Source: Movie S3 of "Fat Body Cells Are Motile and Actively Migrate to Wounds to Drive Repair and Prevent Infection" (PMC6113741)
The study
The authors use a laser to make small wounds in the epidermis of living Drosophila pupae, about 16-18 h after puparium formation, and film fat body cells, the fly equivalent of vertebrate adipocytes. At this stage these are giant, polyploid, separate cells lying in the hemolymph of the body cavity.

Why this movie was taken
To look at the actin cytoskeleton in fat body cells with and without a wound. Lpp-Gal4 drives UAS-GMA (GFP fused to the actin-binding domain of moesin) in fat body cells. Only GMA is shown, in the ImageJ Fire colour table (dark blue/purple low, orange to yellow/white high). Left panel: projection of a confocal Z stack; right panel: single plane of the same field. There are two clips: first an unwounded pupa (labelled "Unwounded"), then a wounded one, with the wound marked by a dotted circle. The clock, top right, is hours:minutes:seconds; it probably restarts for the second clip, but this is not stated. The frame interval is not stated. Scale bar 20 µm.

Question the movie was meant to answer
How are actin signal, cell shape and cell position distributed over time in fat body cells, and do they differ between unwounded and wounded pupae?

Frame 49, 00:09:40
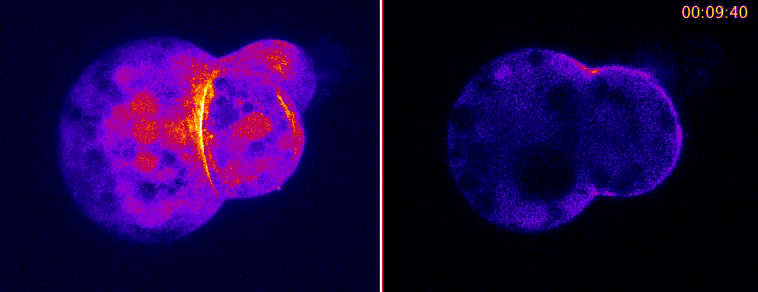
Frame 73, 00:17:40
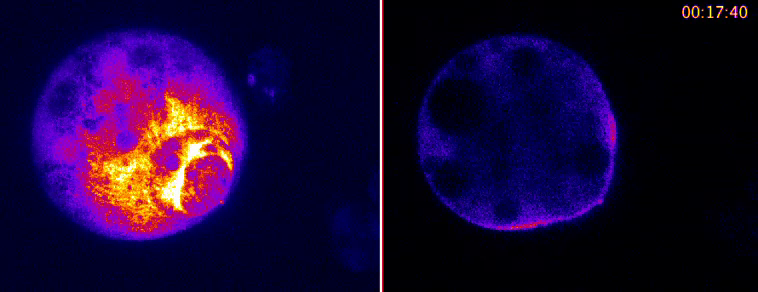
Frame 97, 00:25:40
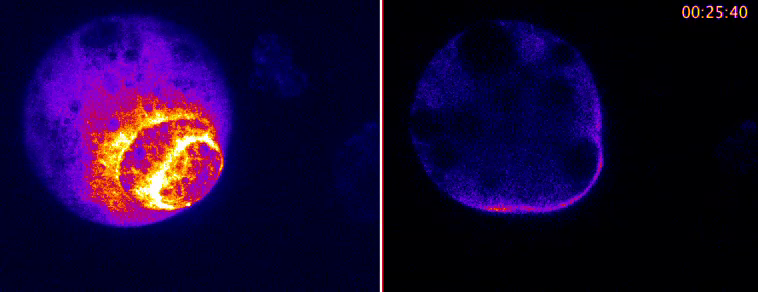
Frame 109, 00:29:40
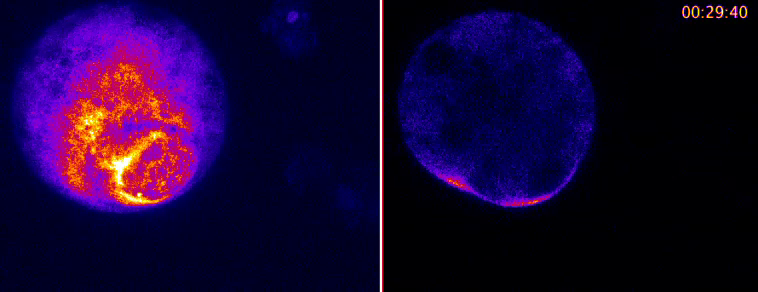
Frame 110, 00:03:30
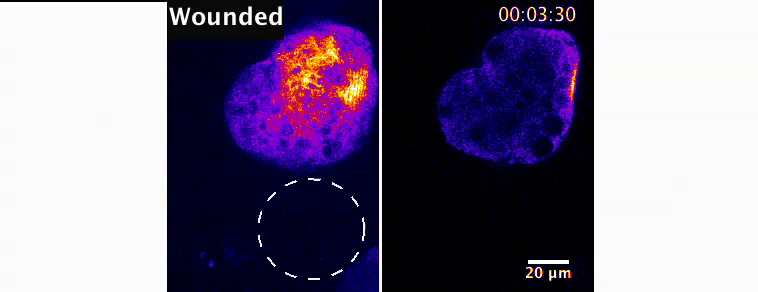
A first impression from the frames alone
The cell interior appears to turn much further than its surface, in the same direction. In the single plane, the largest inclusion moves from the lower side of the cell (9:40), through the left flank (13:20-16:40), to the top (25:40-27:40). By eye this is close to half a turn clockwise in about 18 min. Over the same time a bright punctum on the small lobe's surface moves only about 40 degrees, also clockwise. Rigid rolling would turn both equally. Note 4 mentioned internal flow for one interval, but sustained slip in one direction was not described. One possible cause is asymmetric cortical flow along one flank dragging the cytoplasm into a vortex. Such circulation could be part of the swimming stroke or reveal a handed bias. Following the inclusion between frames is inferred, because one plane cannot prove it is the same object.

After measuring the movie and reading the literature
Contents of a swimming fat cell turn unevenly
In one swimming fly fat cell, a large internal body swung round almost half a turn while the only trackable spot on the cell's surface turned far less, showing that the contents do not turn as one solid piece, but the movie cannot show whether they slip past the cell's own skin.

What cannot be tested comes first: slip between the contents and the cell's own membrane needs several surface marks and a Z stack. The movie offers one surface spot and one plane, in one cell.

Pupal fat body cells swim by squeezing: a band of contracting cortex divides the cell into lobes. The first reader saw the largest dark inclusion of the unwounded cell travel nearly half a turn while a spot on the small lobe moved about 40 degrees.

That motion is real. The inclusion, about 17 um wide, was followed without a jump from f44 to f105. It turned 153 degrees clockwise in f49-103, and 124 against the spot's 44 in f60-104. Lines between landmarks, which need no cell centre, also turn by different amounts, 84 and 48 degrees. Texture flow, checked against known rotations, shows strain beyond rigid turning. Rigid rolling in the plane is excluded. But the chosen inclusion is an extreme: the whole section turned 75 degrees in f60-104.

Whether interior outruns surface is mixed. For it: in f66-80 four of four inclusions out-turned the spot, and the one nearest to it turned 43 degrees against 19 in f60-80. In f46-58 deep texture also outran the rim. Against it: in f80-104 that nearest inclusion lagged the spot, 12 against 25, and an earlier one (T0) matched it. On the far flank in f58-76 the outermost resolvable rim turned at 2.9 degrees per frame, near the 3.2-3.75 of the contents beneath, when the spot moved 0.93. Cortex and cytoplasm within about one micrometre are not resolved. Nor do the two halves form a clean fast and slow pair: 79 against 60 degrees overall.

The likeliest account is that the shrinking lobe empties through the neck along one side. The inclusion starts at the neck and a clockwise swirl fills the main lobe in f50-62, added to a turn of the whole cell. Cause is inference; the later turn at f96-104 has no such neck passage.

Handedness is not supported: both directions occur in two of two cells. None of five other movies opened can test internal turning.

The passages read in the source paper and its Figure 3A do not report it, nor do those of the nearest opened paper, PMC12148041, on the same cells' swimming waves. Shape change moving cytoplasm is known from blebbing germ cells (abstract). What is left as new is small: uneven internal turning in one cell.

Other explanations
1. The interior slips past its own surface: about 20%. For: 4 of 4 inclusions out-turned the punctum in f66-80; R, nearest to it, turned -43 against -19 in f60-80; in f46-58 deep texture outran the rim, -3.4 against -2.1. Against: in f80-104 R turned less than the punctum (-12 against -25); T0 matched it; at f58-76 and f96-104 the far rim kept up nearly or fully. In f46-58 the gradient lies several um inside, not at the rim. The needed test, several true membrane marks around the cell, cannot be done here: the rim signal cannot separate cortex from cytoplasm within about 1 um.
2. Three-dimensional roll about a tilted axis plus deformation: about 20%. For: one plane only; the big inclusion dims near f90. Against: big and R both stay in plane for over 40 frames while landmark lines turn by different angles; residuals exceed the rigid control. A purely rigid in-plane roll is excluded. No Z stack, so not testable.
3. Different inclusions entering the plane: under 5%; small steps and a continuous streak at several depths.
4. Asymmetric cortical actin flow drags one flank: under 5% as sole cause. An actin band extends clockwise along the lower-left flank, but another extends the opposite way on the right, and inclusions slow at that time.
5. Handed bias: not supported; both directions occur in 2 of 2 cells. Unwounded: about -4 deg/frame at f23-25, +3.5 to +3.9 at f32-34, -4.5 at f38. Wounded: -5 at f131, +4.6 to +7.2 at f145-146.

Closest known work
Nearest opened: PMC12148041 (2025, keyword passages). Same cells without wounds; cortical waves compress and deform the cell as they travel rearward and drive random-walk swimming, with some evidence of rearward actin flow. What is left: inclusion paths, uneven internal turning and the swirl, which no returned passage describes.
PMC4328143 (opened by keyword): cortical flows in stable-bleb cells; no inclusion turning in the passages.
Abstracts only: PMC6391022, cytoplasm flows into blebs of zebrafish germ cells by redistribution of contents; same principle, no swirl. PMC10866705, cortical flow reorganises ascidian oocyte cytoplasm. PMC12387757, clockwise nuclear rotation in isolated epithelial cells; here no fixed direction. PMC12849310, detached Dictyostelium with moving cortex but immobile surface particles; a lead for slip.

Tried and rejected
The first tracker lost the big inclusion; the second used a mask that failed where it touches the edge; both were replaced. 'top' broke at f88 and LL moved to an inner inclusion after about f90, so neither is used late; the -34 for LL in f80-104 is discounted. The punctum track is used only from f58. B's track is used only to f80.
My first version said the two halves turn unequally and that R followed the punctum; the interval data speak against that (R -43 vs -19, then -12 vs -25; LL equals R), so it is withdrawn.
The actin kymograph follows signal bands, not material. The rim test was not repeated on the near flank, so there is no matched near-side value. The wounded clip is dim and gives only a rough sign of turning.

